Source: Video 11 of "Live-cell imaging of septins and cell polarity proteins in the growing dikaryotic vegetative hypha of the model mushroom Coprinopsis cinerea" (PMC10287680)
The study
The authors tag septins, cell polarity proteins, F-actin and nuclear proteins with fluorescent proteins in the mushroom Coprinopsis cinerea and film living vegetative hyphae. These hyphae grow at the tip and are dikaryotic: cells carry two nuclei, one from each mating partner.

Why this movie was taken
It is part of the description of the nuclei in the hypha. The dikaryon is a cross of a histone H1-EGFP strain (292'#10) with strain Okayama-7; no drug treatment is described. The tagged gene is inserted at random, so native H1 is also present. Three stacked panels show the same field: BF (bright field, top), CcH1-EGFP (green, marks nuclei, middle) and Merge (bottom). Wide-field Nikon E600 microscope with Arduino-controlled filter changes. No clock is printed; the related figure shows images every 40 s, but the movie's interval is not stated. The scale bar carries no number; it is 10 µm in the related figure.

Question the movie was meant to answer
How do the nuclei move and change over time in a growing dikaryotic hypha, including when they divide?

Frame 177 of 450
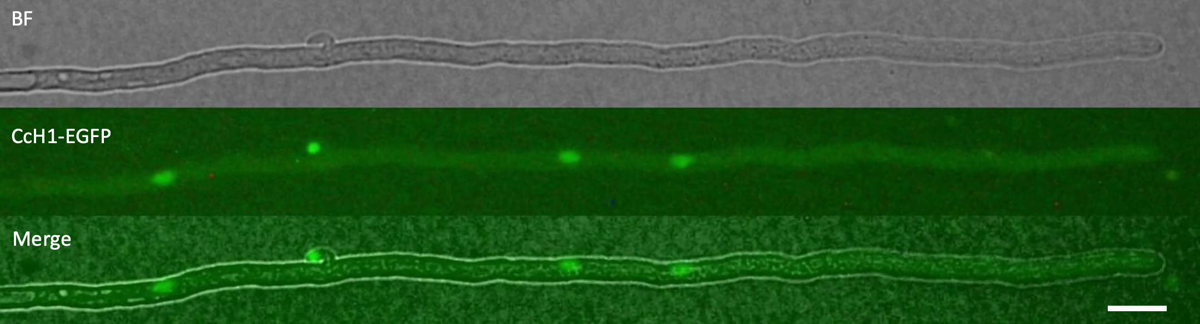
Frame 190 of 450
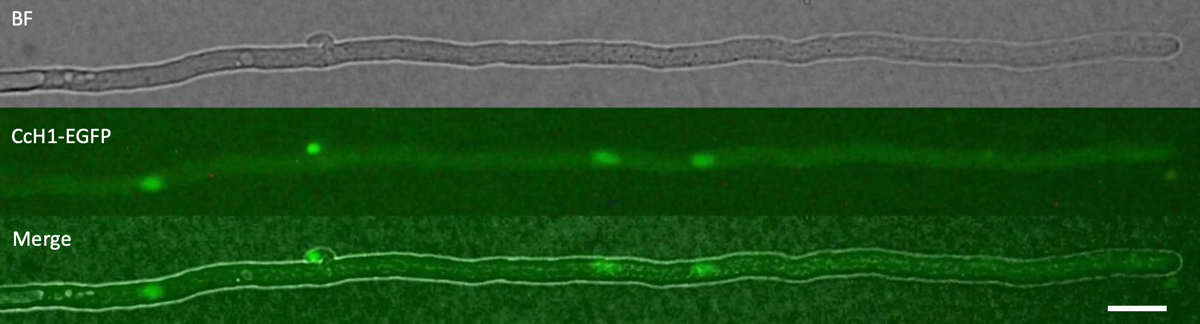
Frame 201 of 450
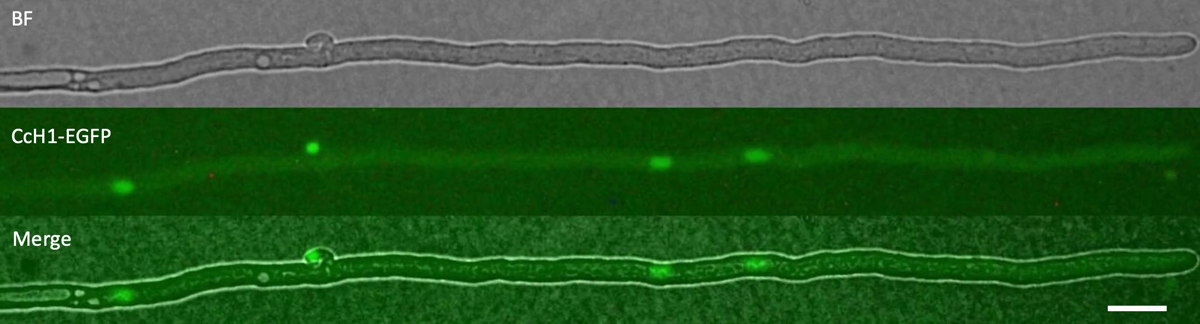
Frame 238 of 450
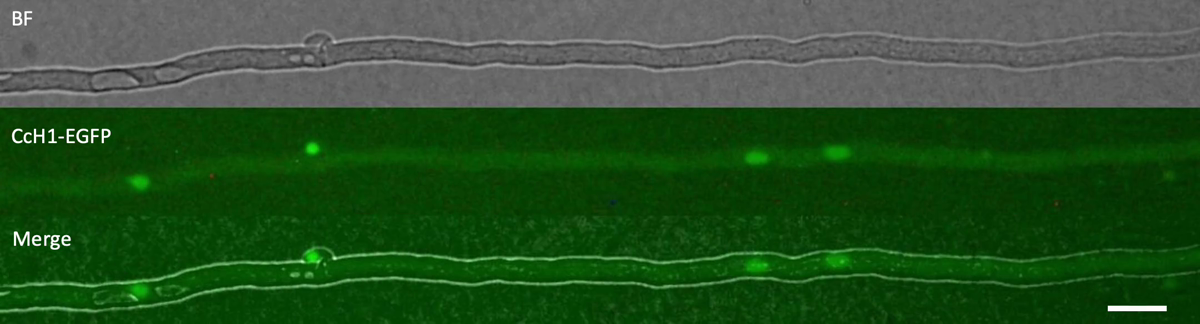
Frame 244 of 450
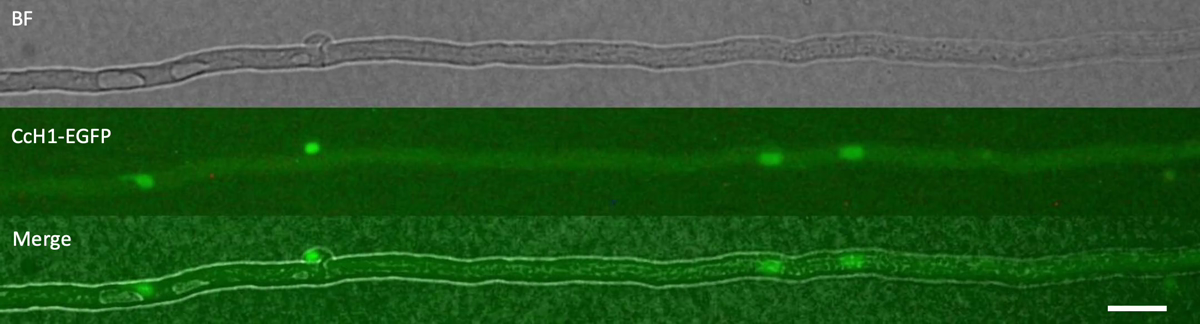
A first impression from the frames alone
The clamp daughter stays compact and bright for the whole wait while its relatives relax. Seen: four daughters are small and bright soon after separation (137). The three hyphal ones become larger and dimmer, while the one in the hook stays small and intense until release, and it is still brighter than its partner at 445. Known: daughters normally decondense and enlarge after mitosis using imported material and cytoplasm. Inference: a tiny, septum-sealed cytoplasm may limit nuclear size or import, or compactness may be actively kept for passage through a small pore. The delay is long compared with mitosis itself.

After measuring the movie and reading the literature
Nucleus trapped in clamp stays small, SUMO-poor
In a growing mushroom hypha, the daughter nucleus shut in the small clamp cell for about half an hour stays at roughly a third to a half the apparent size of its relatives; it carries nearly as much tagged histone as they do, and in two other strains the clamp nucleus takes up only a quarter to a half as much of a nuclear protein, SUMO, for a reason not yet tested.

When a dikaryotic Coprinopsis hypha divides, one of four daughter nuclei is left in the clamp cell until the clamp fuses with the cell behind. The first reader saw that this nucleus stays compact while its relatives relax. That is there: with repeats removed and a 40 s interval, the clamp nucleus measures about 2.0x1.6 um through frames 280-360 against 3.1-3.8x2.0-2.1 um for the other three, with over twice the peak brightness and similar total H1-EGFP. It is not frozen. It roughly doubles in apparent volume over 32 min, but starts smaller and stays smaller. One or two minutes after the single release filmed, it is still compact beside a dim, elongated partner.

The pattern repeats in the two other nuclear-marker movies, so in 3 of 3 clamps. Those movies add something the reader lacked. Tagged SUMO leaves nuclei at mitosis and re-enters. The clamp nucleus ends with about half the Sumo2 of its three relatives in Movie 10 and about a quarter of the Sumo1 of the subapical nucleus in Movie 9, while H1 in Movie 10 is only about 10-17% lower. So the clamp nucleus is small and poor in this soluble protein rather than short of histone.

Why is not settled. A sealed, exhausted pool would keep total clamp SUMO constant. One baseline in Movie 9 suggested that, but other baselines show about a doubling, and in Movie 10 the total rises about threefold. Some SUMO was therefore gained, perhaps before the septum closed; neither movie dates the closure. I still favour limited cytoplasm in and around the clamp (about 50%), as entry starts on time in Movie 10 and then falls behind. Yet entry lags in Movie 9, and two of three relatives in Movie 10 also flatten. Lower import capacity, active compaction and confinement remain open, and low SUMO may follow from small size.

The source reports the trapping and release but, in the passages read, not this difference. It is visible without comment in Fig. 3b; the Fig. 6 schematic draws the nuclei alike. The nearest known result is that undersized fission-yeast daughters slow nuclear growth (PMC6899009). I found no report for a clamp cell.

Limits: one clamp per movie, blur, compressed display values, no clamp volume. The deciding test is to film SUMO and nuclear volume through septum closure and release: limited supply predicts a halt at closure and prompt catch-up on release.

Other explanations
1. Lower import rate or import capacity in the clamp nucleus, e.g. fewer pores or smaller envelope (about 20%). For: slow entry in Movie 9; lower SUMO could be a result of small size rather than its cause. Against: entry on time in Movie 10. Not excluded.
2. Active maintenance of compact chromatin for passage (about 13%). For: compactness persists 1-2 min after the one release. Against: SUMO enters, so the nucleus has re-formed. Not excluded.
3. Mechanical confinement by a clamp about 5 um across (estimate; about 10%). For: nucleus small from the start. Against: no relaxation at frames 438-445, though only 2 images; does not by itself explain low SUMO.
4. Optics: end-on view, focus or blur (under 5%). Against: seen in 3 of 3 clamps on two kinds of microscope, low SUMO, and still compact in the hypha. But hyphal nuclei are partly stretched by movement and vacuoles, so the volume ratio is rough.
5. Genotype (under 3%). By the source's account the clamp nucleus is sister to one of the two apical nuclei, and both relax.

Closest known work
Nearest: PMC6899009 (opened, passages). Fission yeast pom1 mutants divide asymmetrically; in too-small daughters nuclear growth slows as nucleus-to-cell ratio rises, with a limiting-components model. Same: small cytoplasm linked to restrained nuclear growth. Differs: mutant yeast, measured volumes, no trapping or release. Left as new: the small, SUMO-poor nucleus in a wild-type-shaped clamp, cause open.
PMC9410708 (opened, passages): osmotic model of nuclear size, pom1 daughters.
PMC6095493 (opened, passages): H1 moves between nuclei in one compartment of Aspergillus nidulans; a caveat for comparing H1 totals.
PMC5436639 (abstract only): transport and lipid synthesis set nuclear size in fission yeast.
PMC10287680: the source.
Searches on clamp nuclei and small compartments returned no report of this; older, closed-access cytology was not reached.

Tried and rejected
- Conserved clamp SUMO total: first seen with one baseline in Movie 9, rejected as a claim after other baselines and Movie 10 showed a rise.
- Two Movie 10 attempts failed: the first baseline gave negative totals and the second measured the yellow arrow marker; only a check is used.
- First size measure was contaminated by the panel label and hyphal band; replaced by fits.
- Apical-pair fits after frame 361 merge and hit the size limit; not used.
- Clamp volume in bright field failed through a wrong crop; no nucleus-to-cell ratio is claimed.
- The rise in integrated H1 after mitosis is not interpreted (saturation, display scaling).
- Movie 10 fit near x=747 is debris.

